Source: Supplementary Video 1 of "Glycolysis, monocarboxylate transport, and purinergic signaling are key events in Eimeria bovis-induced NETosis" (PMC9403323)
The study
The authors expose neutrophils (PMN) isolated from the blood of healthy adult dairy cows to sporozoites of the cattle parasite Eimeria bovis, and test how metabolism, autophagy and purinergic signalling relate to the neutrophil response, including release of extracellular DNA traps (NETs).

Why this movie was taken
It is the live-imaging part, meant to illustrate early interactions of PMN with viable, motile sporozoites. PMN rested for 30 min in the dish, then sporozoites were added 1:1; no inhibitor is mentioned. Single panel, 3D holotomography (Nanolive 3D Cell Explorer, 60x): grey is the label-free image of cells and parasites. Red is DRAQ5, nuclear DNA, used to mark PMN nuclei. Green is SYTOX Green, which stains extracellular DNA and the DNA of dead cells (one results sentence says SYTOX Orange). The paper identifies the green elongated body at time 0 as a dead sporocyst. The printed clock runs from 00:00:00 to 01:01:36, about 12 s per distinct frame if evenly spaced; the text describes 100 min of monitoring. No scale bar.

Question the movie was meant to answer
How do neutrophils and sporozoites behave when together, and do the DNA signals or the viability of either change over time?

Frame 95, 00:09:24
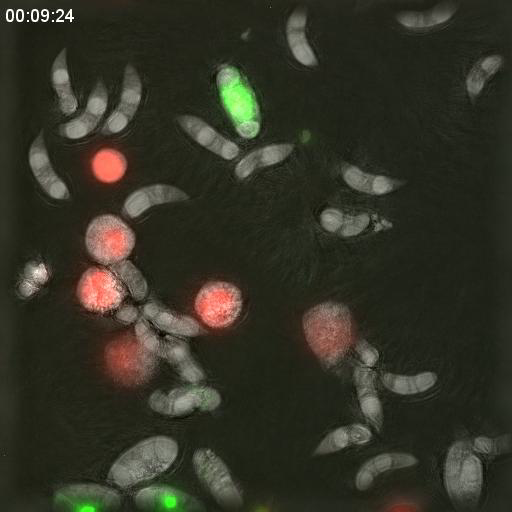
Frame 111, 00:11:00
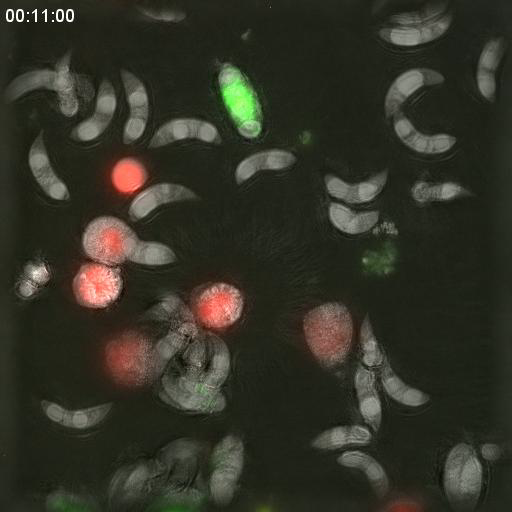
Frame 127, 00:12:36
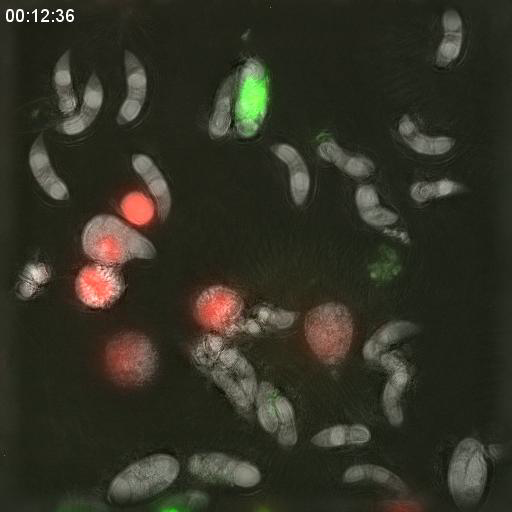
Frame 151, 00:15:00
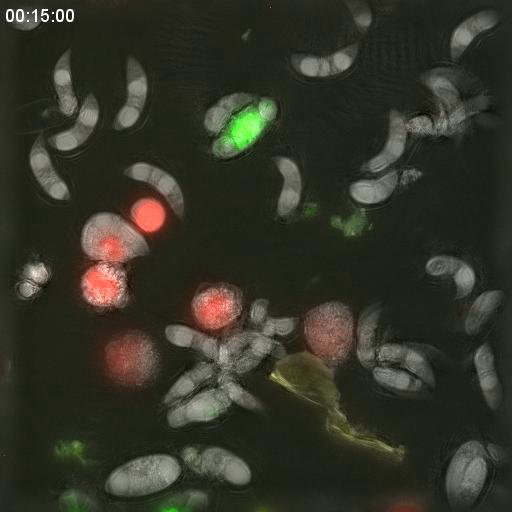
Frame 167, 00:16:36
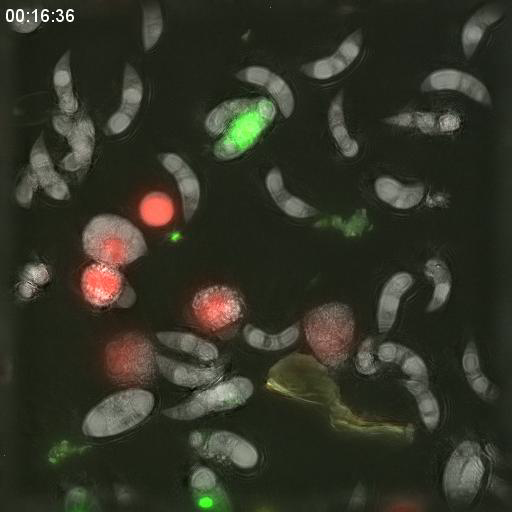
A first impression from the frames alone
A sporozoite enters a leukocyte, half exits, slides back, then outlasts its host. Seen: a parasite is pinched at the cell margin and gone from outside within about 24 s (00:09:24-00:09:48). Half a sporozoite then projects from another flank (00:10:48-00:12:24) and withdraws by about 00:18:00, leaving a larger cell with a displaced nucleus. When the host takes up SYTOX between 00:35:12 and 00:36:00, a crescent with two refractile bodies becomes visible and stays SYTOX-poor to 01:01:36. Known: apicomplexan zoites can enter actively and can traverse cells. Inference: an exit that failed or was reversed, with the parasite surviving inside. Entry beneath the cell, and delayed wrapping by host membrane, remain possible. The half-exit and retraction is the unusual part.

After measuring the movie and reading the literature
Parasite enters neutrophil, half leaves, slides back in
In 1 of 5 white blood cells filmed, a cattle parasite disappeared into the cell in under a minute, stuck half its body out of another side, slid back over about seven minutes and was still visible there after the cell died, almost exactly as the paper's authors already describe.

Not testable with this movie: whether host membrane enclosed the parasite, what pulled it back, and whether it survived. It is one event, in 1 of 5 adherent cells, without a replicate movie.

The event itself is easy to see. A sporozoite reaches the lower flank of the upper left cell at 09:24, is pinched at the margin at 09:36 and is gone from outside at 09:48. A refractile body appears within the host outline at once. The outline grows from 1987 px to about 2350-2390 px and settles at 2555 px. Within a minute a pointed half-parasite comes out of the right flank, reaching 42 px at 10:48; it shrinks to 22 px at frame 125, 10 px at frame 151 and under 4 px by 18:00. Area then holds at 2461-2646 px until frame 353 and outside sporozoites stay separately visible, so the late crescent is not a newcomer. SYTOX rises over the host nucleus at frames 355-357, exposing a crescent with two refractile bodies.

Entry with a failed or reversed exit is the best reading. A sporozoite overlapping another cell stayed visible and moved off, which speaks mildly against mere overlap here. Active backing-up versus host membrane drawing over the parasite remains open; the broadening neck would suit the latter, as inference.

'Outlasts its host' is the weak part. Only the right-hand sector of the crescent is as dark as the glow on the parasite-free side; the upper sectors are brighter (for example 104-111 against 83 units at frame 441). This is far below the 188-200 of a free sporozoite that died, but overlap with the saturated host signal prevents a verdict. Nor can the host's death be credited to the parasite: 5 of 5 cells became SYTOX-positive, and the neighbour below did so first.

Decisively, the source paper describes the event: invasion at minute 9 in 36 s, an attempt to escape, slow retrograde return over 7.5 min, host death at minute 35 with the sporozoite inside, and red arrows in Figure 5A. My timings agree. Figures 3, 4 and 8 and the supplement do not show it. Related transit and wrapping are known in Plasmodium and Toxoplasma; limited searches found no slide-back elsewhere. The observation is right, but already in the source paper.

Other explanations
(1) Parasite under or against the cell, never enclosed: about 12%. For: projected view. Against: pinching, immediate area gain, refractile body in the outline, and an overlapping parasite on another cell that stayed visible.
(2) Withdrawal by host membrane wrapping or phagocytosis: about 40% as mechanism of the return, compatible with prior active entry. For: neck broadens to a smooth teardrop from frame 125; return takes minutes, entry about 30 s. Against: no membrane label, untested.
(3) Unruptured vacuole or membrane tether pulls it back: about 35% as mechanism; membrane-surrounded migration is known in Plasmodium. Untested here.
(4) Late crescent is another sporozoite: about 3%.
(5) Artefact or splice: below 2%.

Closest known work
Nearest: PMC9403323 (the source, opened): same cell, event, timings and interpretation. Left as new: only that the neighbour died first and that the parasite's SYTOX state is ambiguous. PMC2963283 (opened): Plasmodium sporozoites migrate through hepatocytes surrounded by host membrane, some drag membrane on leaving; similar transit, different parasite and cell, no slide-back. PMC5101828 (opened in part): Toxoplasma myosin A mutants enter by host wrapping or fail and are thrust backward; mutants, during entry. PMC7880050 (not opened, search abstract): early egress of E. tenella sporozoites under nitric oxide; no return. PMC7912269 and PMC4349228 (opened in part): E. bovis with bovine PMN; no such live event in passages read. Source's ref. 74 not opened.

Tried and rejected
First area measure merged neighbours, replaced. First SYTOX-onset windows misplaced, replaced. Late arrival rejected. Splice rejected. Parasite-caused host death not supported: 5 of 5 cells died, a neighbour first. Uniformly SYTOX-poor crescent not supported: two of three sectors exceed the glow on the parasite-free side. A second example sought on the right and centre cells: none found; contacts there stayed visible or moved off.

